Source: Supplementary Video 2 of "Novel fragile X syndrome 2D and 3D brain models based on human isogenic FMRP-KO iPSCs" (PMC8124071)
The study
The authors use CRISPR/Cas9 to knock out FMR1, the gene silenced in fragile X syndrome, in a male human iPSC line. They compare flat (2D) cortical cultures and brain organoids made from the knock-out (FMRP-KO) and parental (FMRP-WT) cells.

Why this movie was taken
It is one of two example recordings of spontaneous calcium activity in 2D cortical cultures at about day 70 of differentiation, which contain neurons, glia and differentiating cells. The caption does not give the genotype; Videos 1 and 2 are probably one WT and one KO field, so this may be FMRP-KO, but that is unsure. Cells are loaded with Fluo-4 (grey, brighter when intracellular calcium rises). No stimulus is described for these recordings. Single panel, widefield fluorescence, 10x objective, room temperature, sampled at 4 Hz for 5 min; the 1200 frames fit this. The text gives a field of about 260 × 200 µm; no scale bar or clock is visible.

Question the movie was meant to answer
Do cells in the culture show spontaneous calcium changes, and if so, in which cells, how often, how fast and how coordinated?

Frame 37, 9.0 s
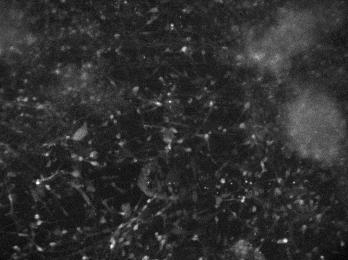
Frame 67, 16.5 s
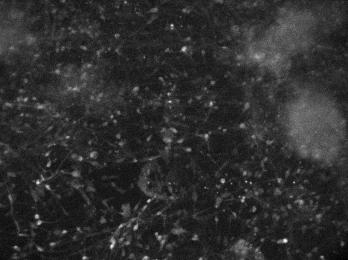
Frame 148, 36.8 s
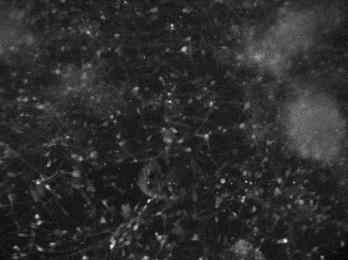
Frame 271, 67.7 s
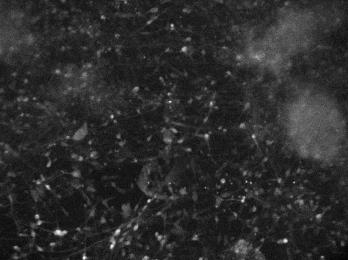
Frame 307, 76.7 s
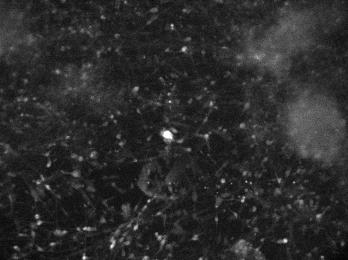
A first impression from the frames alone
Several slow repeaters fire at progressively shorter intervals through the recording. Seen, using approximate event times from the notes and sheets. Bipolar soma: about 22, 107, 182, 249 and 290 s (gaps near 85, 75, 67, 41 s). Spindle soma left of the mass: about 8, 121, 202 and 256 s (gaps near 113, 81, 54 s). Compact cell: about 8, 118, 206 and 290 s (gaps near 110, 88, 84 s). Tapered cell: about 31, 161 and 261 s (gaps near 130, 100 s). The notes call these cells independent, but all four accelerate. Inference: a slow change shared by the culture may be raising excitability, such as building IP3 or ATP tone, store overfilling, or light stress from continuous imaging. I picked these cells because they are conspicuous, and the flat cell inside the mass goes the other way (about 58, 138, 274 s), so the trend is unproven for the whole field.

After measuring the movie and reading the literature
Accelerating cells do not mean a speeding culture
Four conspicuous slow-firing cells really do fire at ever shorter intervals, but the culture as a whole does not speed up: shortening is found only among cells that fired in the first half minute, mostly on the left side, and a quiet spell at 70-90 seconds explains part of it but not all.

The deciding test, separating culture-wide excitability from a light or handling effect, cannot be run: these movies have no dark start or light-dose series. A second test came out partly against my first explanation, as given below.

The reader saw four slender slow cells whose calcium events come closer together, and wondered whether the culture was becoming more excitable. All four behave as described (4 of 4): the bipolar soma's intervals are 85, 75, 65 and 42 s, the spindle soma's 118, 81 and 54 s. Events are large, the gaps empty, and drift and focus steady.

The culture-wide reading is not supported. Over 94 spots 57 shorten and 36 lengthen, p=0.02, but only 43 and 27 of 71 well-separated spots, p=0.07, and 39 and 27 without the four named cells, p=0.11; a looser threshold restores it, 59 and 32, p=0.005. Dropping the first interval gives 30 and 25; cells with five or more events give 11 and 15. Total activity rises then falls: 118, 161 and 113 onsets per 100 s. Cells that first fired within 30 s shorten (33 of 42), later ones do not (10 of 29; difference p=0.001). The left half shortens (34 and 16), the right does not (9 and 11).

A quiet spell at 70-90 s, 6 onsets where about 26 are average, explains part of this. It is clear in the left half (scan p<0.001), not in the right (p=0.20). Rescaling time to the population rate abolishes the field-wide trend at the main threshold (35 and 36), but early cells still shorten (28 and 14), and a trend remains at the loosest threshold (57 and 35, p=0.05). Rescaling to neighbours within about 50 px leaves early cells at 27 and 15, p=0.02. So the lull is a partial account, and something particular to early, mostly left-sided cells is left. A response to recording start is possible, but the excess at 0-10 s is not significant (p=0.28). The split was chosen after seeing the data.

Video 1 shows no net shortening (27 and 22), no early-cell effect (7 and 7) and no significant lull, with limited power (0.43).

The source paper reports mean frequency and synchrony (Fig. 5); Fig. 4, S2, S4 and S5 add no time trend. The nearest opened work describes spontaneous astrocyte spikes as random, without feedback on the interval scale (PMC2917103). What is new is small: a regional lull and an early-cell trend in one field, cause untested. It is scored low.

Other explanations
1. Slow rise in excitability shared by the culture (the reader's inference: IP3, ATP, store filling, light stress). For: 4 of 4 named cells; net shortening at loose thresholds. Against: rate rises then falls, late cells 10/18, right half 9/11, Video 1 27/22. About 7% for the field.
2. Adaptation restricted to early starters, or to a left-side subset: a start-of-recording reaction (light, handling), or a regional change. For: residual after rescaling; left early 26/5. Against: start excess not significant (p=0.28), 10 s cut not significant, Video 1 early cells 7/7. About 15%.
3. Cell-intrinsic acceleration in a few slender cells. Four cells with 2-4 intervals each cannot show it; cannot be excluded. About 10%.
4. Artefact of missed events, crosstalk, drift, focus or bleaching. Against: a check traces, 12 px spacing and annulus subtraction, drift and sharpness. Under 3%.
5. Dye-related change: Fluo-4 AM can itself induce slow spikes (PMC2835761). Amplitude falls in 37 of 41 cells here, 9 of 20 in Video 1. A possible cause within 2 or 3; not testable here.

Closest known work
Nearest opened: PMC2917103 (passages). Spontaneous spikes in unstimulated cultured astrocytes have random, variable intervals with no feedback on the interval time scale. Same: irregular slow spontaneous events. Left as new: a lull and a shortening limited to early-firing cells, in one field only.
- PMC8124071 (source, opened): same preparation; mean frequency only.
- PMC10754692 (opened in passages): after stimulation intervals lengthen while amplitude falls; opposite direction.
- PMC2835761 (opened in passages): Fluo-4 AM induces slow spikes in rat SCN; intervals without discernible temporal pattern.
- PMC7642238 (opened in passages): fast spikes and slow waves in human neurons, media phototoxicity; no interval trend seen in the passages.
- PMC8534573 (opened in passages): frequency change over days of differentiation.
- PMC7566175 (opened in passages): review; nothing on interval trends in the passages.
- PMC6946540 (seen in search only): blue light alters gene expression in neuron cultures through media.

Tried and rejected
- My claim that the lull fully explains the trend: rejected by time rescaling.
- My claim of a start burst: 0-10 s excess not significant after scanning, p=0.28.
- My claim of a whole-field lull: clear in the left and top halves only.
- Early/late difference as a selection effect of a fixed window: circular-shift null centred near 0, observed -0.361, p<0.01; weaker at the loose threshold, p=0.05.
- Missed events, drift, focus, crosstalk: checks.
- Slow class shows the slope (49/26, p=0.01), fast class does not (8/10, p=0.48); against my reading, slow cells do shorten on average.
- Dropping the last interval keeps the slope, 38/18, p=0.03. In Video 1 the same test gives 23/10, p<0.001, but dropping the first gives 10/23, p=0.97: a mid-recording peak in rate, not a steady trend.
- Searches for light-driven acceleration found no match in titles and openings.

